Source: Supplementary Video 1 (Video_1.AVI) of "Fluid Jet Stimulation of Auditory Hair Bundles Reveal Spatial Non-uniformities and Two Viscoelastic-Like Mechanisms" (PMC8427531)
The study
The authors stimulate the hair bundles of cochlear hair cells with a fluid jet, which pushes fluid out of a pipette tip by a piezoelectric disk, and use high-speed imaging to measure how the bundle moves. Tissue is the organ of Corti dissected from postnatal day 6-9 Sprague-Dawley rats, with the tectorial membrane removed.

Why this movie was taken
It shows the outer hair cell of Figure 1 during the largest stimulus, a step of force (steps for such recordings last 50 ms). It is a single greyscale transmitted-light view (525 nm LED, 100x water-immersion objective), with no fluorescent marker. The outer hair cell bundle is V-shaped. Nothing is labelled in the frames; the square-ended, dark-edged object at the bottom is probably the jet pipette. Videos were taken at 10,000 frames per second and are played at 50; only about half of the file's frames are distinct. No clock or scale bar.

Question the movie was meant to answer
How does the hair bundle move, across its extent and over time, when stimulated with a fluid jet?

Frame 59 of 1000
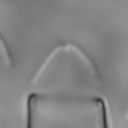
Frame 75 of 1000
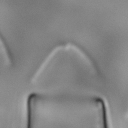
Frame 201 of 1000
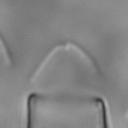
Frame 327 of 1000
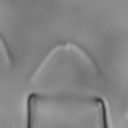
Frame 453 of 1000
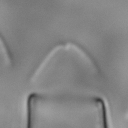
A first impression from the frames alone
Two time scales of motion, a submillisecond jump and a creep over roughly 10 to 15 ms, shared by all parts. Seen: most of the deflection arrives within about 2 ms, then every part creeps the same way for tens of milliseconds. A fast recoil and a slow tail follow the end of the step. Vertex and arms gain and lose similar fractions even though their amplitudes differ. Inference: a shared time course despite unequal amplitude points to a bundle-wide viscoelastic process, or to the jet's own force profile, more than to local slippage in one arm. The 50 ms step and 10,000 frames per second come from the background; no clock confirms them.

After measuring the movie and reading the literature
Hair bundle jumps, then creeps, under steady push
When a fluid jet pushes on this one sensory hair bundle, all 13 tracked points jump about two thirds of the way within 2 milliseconds and then creep on for tens of milliseconds at nearly the same relative pace, which the source paper already reports and models.

What cannot be decided from the movie comes first: it carries no force calibration, no fixed or link-cut cell and no channel block, so the cause of the creep is not tested in it.

What is seen: in one outer hair cell and one step, 13 of 13 usable points jump, creep, recoil and relax slowly. Each covers 62-73% of its final travel by 2 ms and 92-95% by 20 ms, although final travel ranges from 1.3 to 2.8 pixels. After an onset too fast to resolve, two exponentials near 1.5 and 16 ms are needed. A synthetic square step stays square in the same tracker. The 0.2 ms per frame assumes a 50 ms step, consistent with the paper's axis. Three columns at the arm ends could not be tracked.

Timing is alike rather than identical. One pattern holds 99.88% of the power, but fitted slow constants differ between regions without consistent order. This speaks against slippage in one arm and cannot separate bundle from jet. In the only other movie, an inner hair cell, the left half creeps but the right overshoots, which the paper attributes to debris, so the claim covers this cell only.

The paper already has the result. Its title names two viscoelastic-like mechanisms; Figure 1 plots this cell at three positions; Figure 6 fits creep in 47 cells and shows a square fibre response in front of the bundle; Figure 2 shows a fixed bundle that is clearly squarer; Figure 7 gives the passive model. Tobin and colleagues reported jet-evoked creep earlier, strongly reduced by EDTA. Passive bundle mechanics is therefore the best explanation, mainly on the paper's evidence.

Two measurements went against a perfectly square drive acting on a linear bundle. The pipette image rises from about 0.89 to 0.98 during the step. But it rings at 717 Hz where the bundle does not, its ringing template shows no consistent creep, and Video 2's pipette does not creep steadily, so it is a warning, not evidence that the jet explains the creep. Second, recoil exceeds onset at matched delay in 13 of 13 points, by 15-17% on average over 0.4-4 ms, and a one-sample timing error does not remove it beyond 1 ms. In Video 2 only 5 of 13 points clearly agree, all on the side away from the overshoot. Unequal jet steps are the simpler reading; bundle nonlinearity is untested. A fibre record at this position, comparing onset with offset, would decide it.

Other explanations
1. Jet force itself creeps. Partial contributor to the late part: about 25%; whole cause: under 5%. For: pipette edges average 0.89 of end value at 6-20 ms and rise to 0.98; bundle-shape coefficient 0.59 +/- 0.06 on, 0.33 +/- 0.06 off (left edge alone off: 0.10 +/- 0.09, not significant); comparison boxes too noisy to be a clean control. Fixed-bundle traces retain small creep, which either bundle or jet could cause. Against: in the first few ms the pipette is already at 0.86-0.94 while the bundle is at 0.66-0.79; the pipette rings at about 717 Hz (amplitude 0.4) and the bundle does not (about 0.005), so pipette motion is a poor stand-in for drag; in Video 2 the pipette is at 0.96-1.00 by 6-20 ms, then 0.93-0.96, without steady creep; the paper's front fibre is square.
2. Bundle slows the flow around itself: contributor, about 15%. Fibre behind the bundle creeps (Fig 6E). Against as sole cause: the paper cites creep with fibre stimulation.
3. Myosin adaptation or tip-link relaxation: contributor, about 15%. Tobin 2019: creep strongly reduced by EDTA. Against as sole cause: creep in fixed cells.
4. Slippage in one arm: under 5%; all 13 points creep.
5. Tracker, duplicate-frame or drift artefact: under 2%.

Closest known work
Nearest: PMC8427531 (source, opened): same cell, same creep, same double exponential, fibre control, passive model. Left over: only per-position kinetics and the onset/recoil comparison in this one cell, both of uncertain cause. PMC6464607 (Tobin 2019, passages opened): jet force steps on rat bundles give fast deflection then creep (12% outer, 22% inner), strongly reduced by EDTA; differs in a photodiode on the bundle tip, no spatial map. PMC4758935 (passages opened): similar jet, the passages returned do not discuss creep. Caprara 2019 and 2020, Howard and Hudspeth 1987, Russell 1992, Kennedy 2005 and Beurg 2008 are cited by the source for creep; not opened. Title searches for the Caprara papers found nothing.

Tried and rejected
Tracking at columns 36, 92, 96 discarded (saturated or sign flipped). Gradient shift of pipette and neighbouring bundle: too noisy. Pipette template without cross-validation is offset-biased; its ringing-mode template gave 0.90, 1.11, 0.93, 1.01, 1.00 (both edges), no consistent creep, which goes against pipette creep; its slow-exponential fit did not converge, so its dAIC is not used. First cross-validated version had an odd/even scale artefact, fixed in a check. Comparison boxes (blank, interior, corner) too noisy to validate a check. Neighbouring bundle rejected as a force monitor. Video 2's pipette does not reproduce steady creep.

